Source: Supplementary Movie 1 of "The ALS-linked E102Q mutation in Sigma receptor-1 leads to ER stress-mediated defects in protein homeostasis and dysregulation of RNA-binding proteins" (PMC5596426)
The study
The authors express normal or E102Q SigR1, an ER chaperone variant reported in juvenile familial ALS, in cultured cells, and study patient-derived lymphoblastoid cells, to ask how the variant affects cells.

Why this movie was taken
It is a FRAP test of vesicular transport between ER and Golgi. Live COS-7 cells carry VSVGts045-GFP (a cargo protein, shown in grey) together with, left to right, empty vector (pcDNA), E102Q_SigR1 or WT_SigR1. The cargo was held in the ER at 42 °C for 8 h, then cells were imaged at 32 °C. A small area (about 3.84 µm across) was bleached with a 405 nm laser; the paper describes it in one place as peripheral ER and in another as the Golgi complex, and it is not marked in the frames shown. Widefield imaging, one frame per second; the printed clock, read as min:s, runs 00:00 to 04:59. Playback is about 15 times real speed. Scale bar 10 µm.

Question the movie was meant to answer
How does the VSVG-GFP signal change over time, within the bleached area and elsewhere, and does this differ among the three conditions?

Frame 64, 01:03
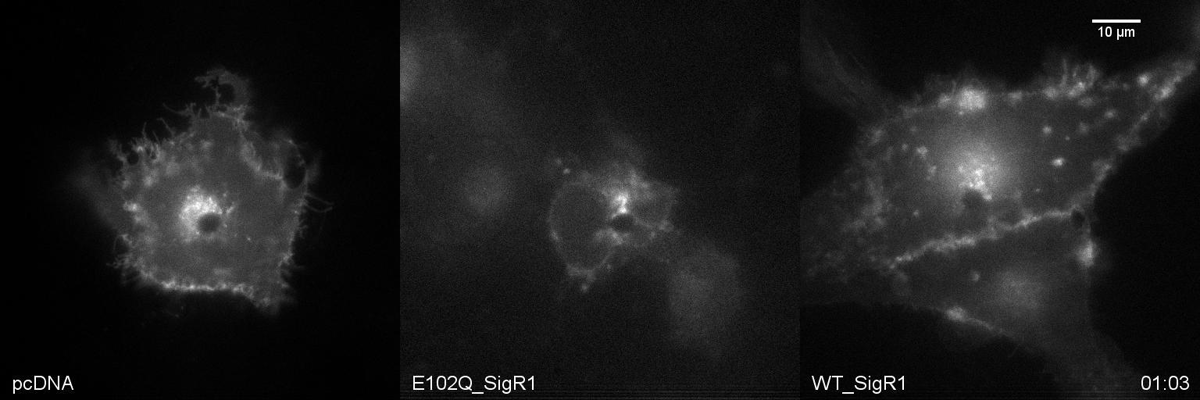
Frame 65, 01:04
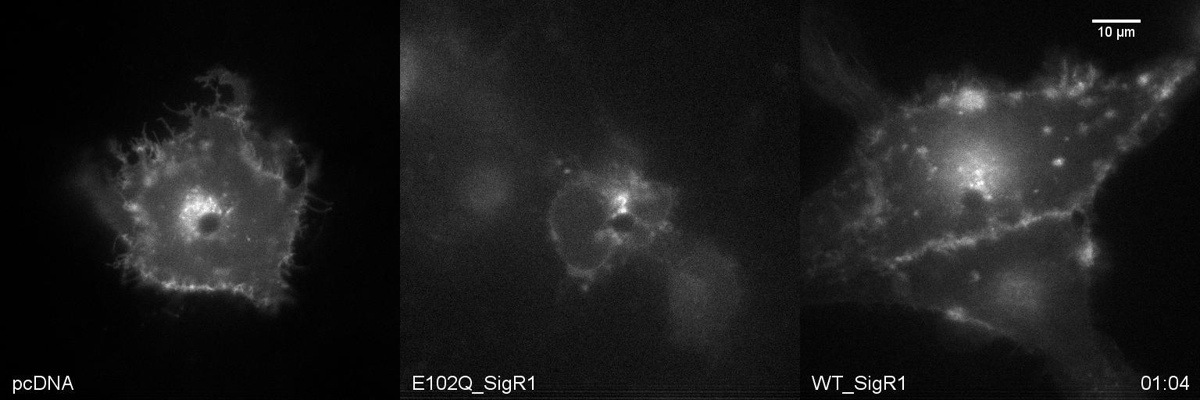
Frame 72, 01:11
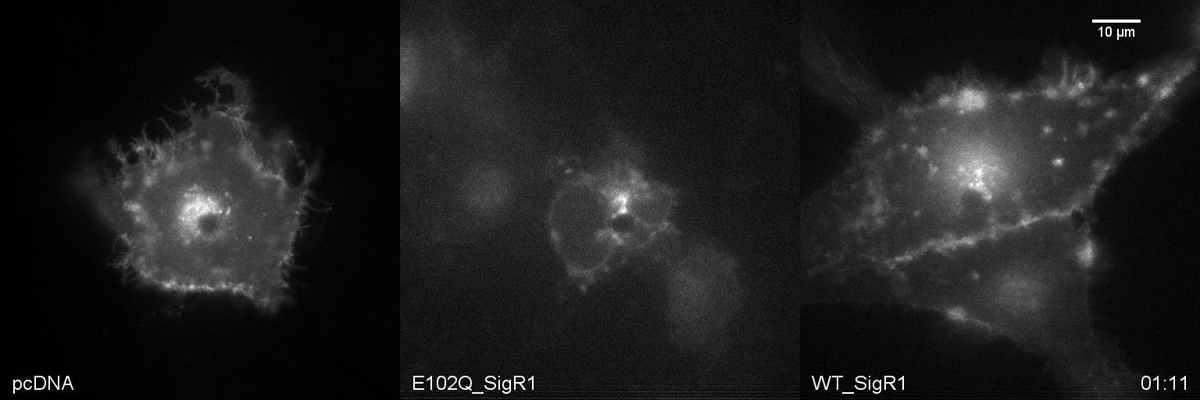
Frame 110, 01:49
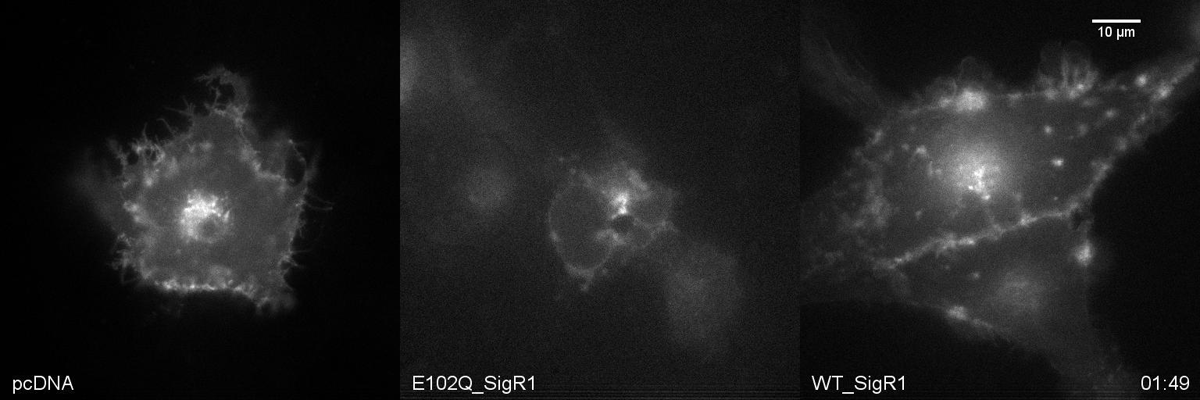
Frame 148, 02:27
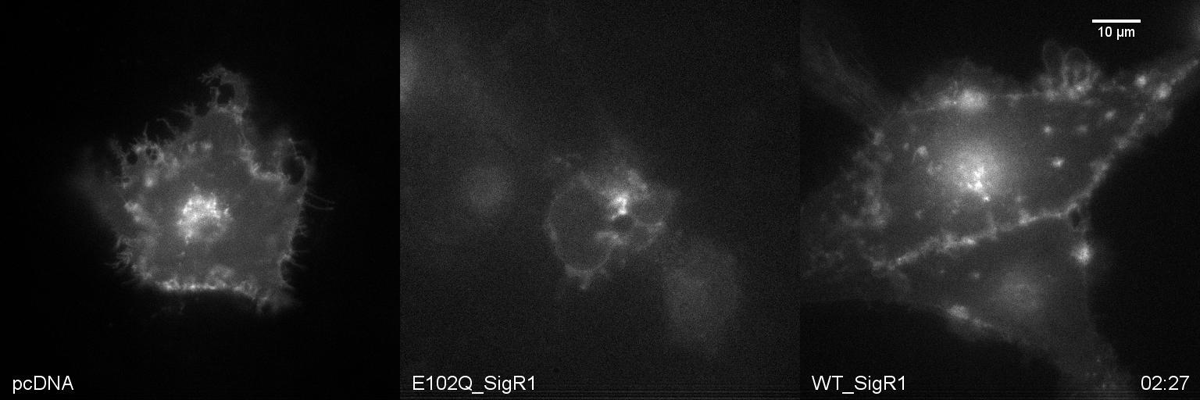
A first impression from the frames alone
The E102Q_SigR1 hole stays dark for minutes while the adjoining unbleached cargo keeps its brightness. Frames: the pcDNA and WT_SigR1 spots blend into their clusters by about 01:49 to 03:43. The E102Q_SigR1 hole stays a bounded dark disc past 03:43, then greys and narrows late. The bright remnant directly beside it shows no matching loss. Inference: this looks like poor lateral exchange between neighbouring Golgi elements as well as slow ER supply, so the variant might act on Golgi continuity or on how much cargo is in transit. The late closing is partly the remnant edge moving in. One cell, a small pool and about two-thirds of the brightest cargo bleached could produce the same lag without any variant effect.

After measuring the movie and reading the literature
Mutant cell's bleached Golgi spot barely refills
In the one cell shown with the ALS-linked SigR1 variant, a bleached spot in the cargo-filled Golgi area regained only about a tenth of its signal in four minutes, a lag the paper already plots, and the steady brightness of the neighbouring cargo does not show why because it is equally steady in the two control cells.

Cargo can return to a bleached Golgi patch from the ER or sideways from neighbouring Golgi membrane. The first reader saw an E102Q SigR1 patch stay dark beside a bright remnant and suspected failed sideways exchange. The decisive experiments, matched cells with a Golgi marker and half- versus whole-Golgi bleaching, cannot be run here, and the movie holds one cell per condition.

The dark hole is real in that one cell. Normalised recovery reaches 0.10 by frame 295, against 0.38 and 0.27 in the two controls, from bleached areas of similar size (5.0 versus 5.4 and 5.4 µm). The cluster shifts 0.7 µm and the hole narrows late, inflating the E102Q signal. Saturated pre-bleach pixels make absolute fractions approximate.

The remnant argument fails as stated. Brightness is kept at 0.93 in E102Q, but also 0.89 and 0.91 in controls, so a steady remnant cannot distinguish blocked from normal exchange. The part nearest the E102Q hole even dims slightly more than the distant part, 0.91 versus 0.955, which speaks mildly against 'no matching loss', though the cell reference falls further.

Two further tests are mixed. If each hole mixed fully with its own remnant, E102Q would have reached 0.18 of that level, pcDNA 0.64 and WT 0.42, although E102Q and pcDNA remnants touch a similar share of the rim. Small pool size alone is therefore not enough. But refilling biased toward the remnant is strong only in pcDNA; in WT it is weak early, and E102Q gains too little for its absence to mean much.

Other causes remain open. The two E102Q lobes may have been separate before bleaching, surface cargo is evident only in controls, and the bleach flash is several-fold brighter on display than in WT and over thirty-fold brighter than in pcDNA, so bleaching or imaging was not matched.

The paper shows this cell in Fig. 6b and the group lag in Fig. 6c, explained as impaired ER-to-Golgi transport; Fig. 1g reports Golgi dispersal in other cells. It does not discuss lateral exchange in the passages read. By eye, the two control labels are swapped between movie and figure. Partial-Golgi FRAP for continuity is established; transport defects are known for other ALS variants, not P56S-VAPB.

Verdict: a confirmed, published lag. Lateral continuity is a weakly supported, untested mechanism.

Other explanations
1. Cell-to-cell difference in cargo stage or pool size rather than the variant (about 0.35 as main cause in this cell). For: 488 bright px left after bleaching vs 1354 and 1981; both controls show surface cargo, E102Q none evident, so surface and post-Golgi signal in the widefield column can help refill control holes. Against: pool size alone does not explain it (mixing test), and pcDNA ends at 122, above its non-Golgi ring of 71-106; WT ends at 102 vs 71-91.
2. Bleached piece and remnant were separate, or no Golgi membrane remained in the hole (about 0.3, overlaps 1). For: two lobes joined at a neck before bleaching. Untested without a marker.
3. Unequal bleaching or imaging, including 405 nm damage (about 0.15). For: flash background rises about 177 display units in E102Q, 45-55 in WT, about 5 in pcDNA, so dose, exposure, gain or display was not matched, although Methods say the pulse was constant. Against: E102Q bleached diameter is not larger (5.0 vs 5.4 µm). Noise-based gain estimate inconclusive.
4. Larger fraction bleached. Against: at least 0.56 vs 0.55 and 0.50, lower bounds because of clipping.
5. Drift or focus. Rejected as main cause; drift inflates the late E102Q signal. Focus was not measured.

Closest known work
Nearest: PMC5596426 (opened), same cell and same lag. Left as new: only the unproven idea of reduced lateral exchange, plus measurements that remnant brightness is uninformative.
PMC4058077 (opened passages): partial-Golgi FRAP as a test of ribbon continuity; loss of GRASP65 slows a cis-Golgi resident, not a trans enzyme. Same logic; resident proteins, n = 10 cells, no SigR1.
PMC10665471 (opened passages): ALS cyclin F S621G inhibits ER-Golgi transport of VSVGts045; fixed-cell assay, no match for 'photobleach'.
PMC11584443 (opened passages): C9orf72 dipeptide repeats perturb ER-Golgi transport with Golgi fragmentation; fixed VSVGts045 assay.
PMC4237408 (opened passages): P56S-VAPB, another ALS ER protein, did not alter VSVG transport; counterexample.
PMC4672084, PMC4621950 (search listing only): reviews of Golgi fragmentation in ALS.
My searches found no paper testing lateral Golgi exchange with E102Q SigR1.

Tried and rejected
Drift as the cause of the dark hole: rejected, it adds recovery. Remnant brightness as evidence of blocked exchange: rejected, steady in 3 of 3 cells. Small pool alone: not sufficient under a simple mixing estimate. Surface haze alone: not sufficient. Larger bleached fraction: not supported, but clipped. Remnant-side bias as a firm test: strong in pcDNA, weak early in WT once sides are scaled to what was bleached, and undetectable in E102Q because gain is small. Noise-based estimate of gain: inconclusive. Near-edge remnant in WT: too few pixels.

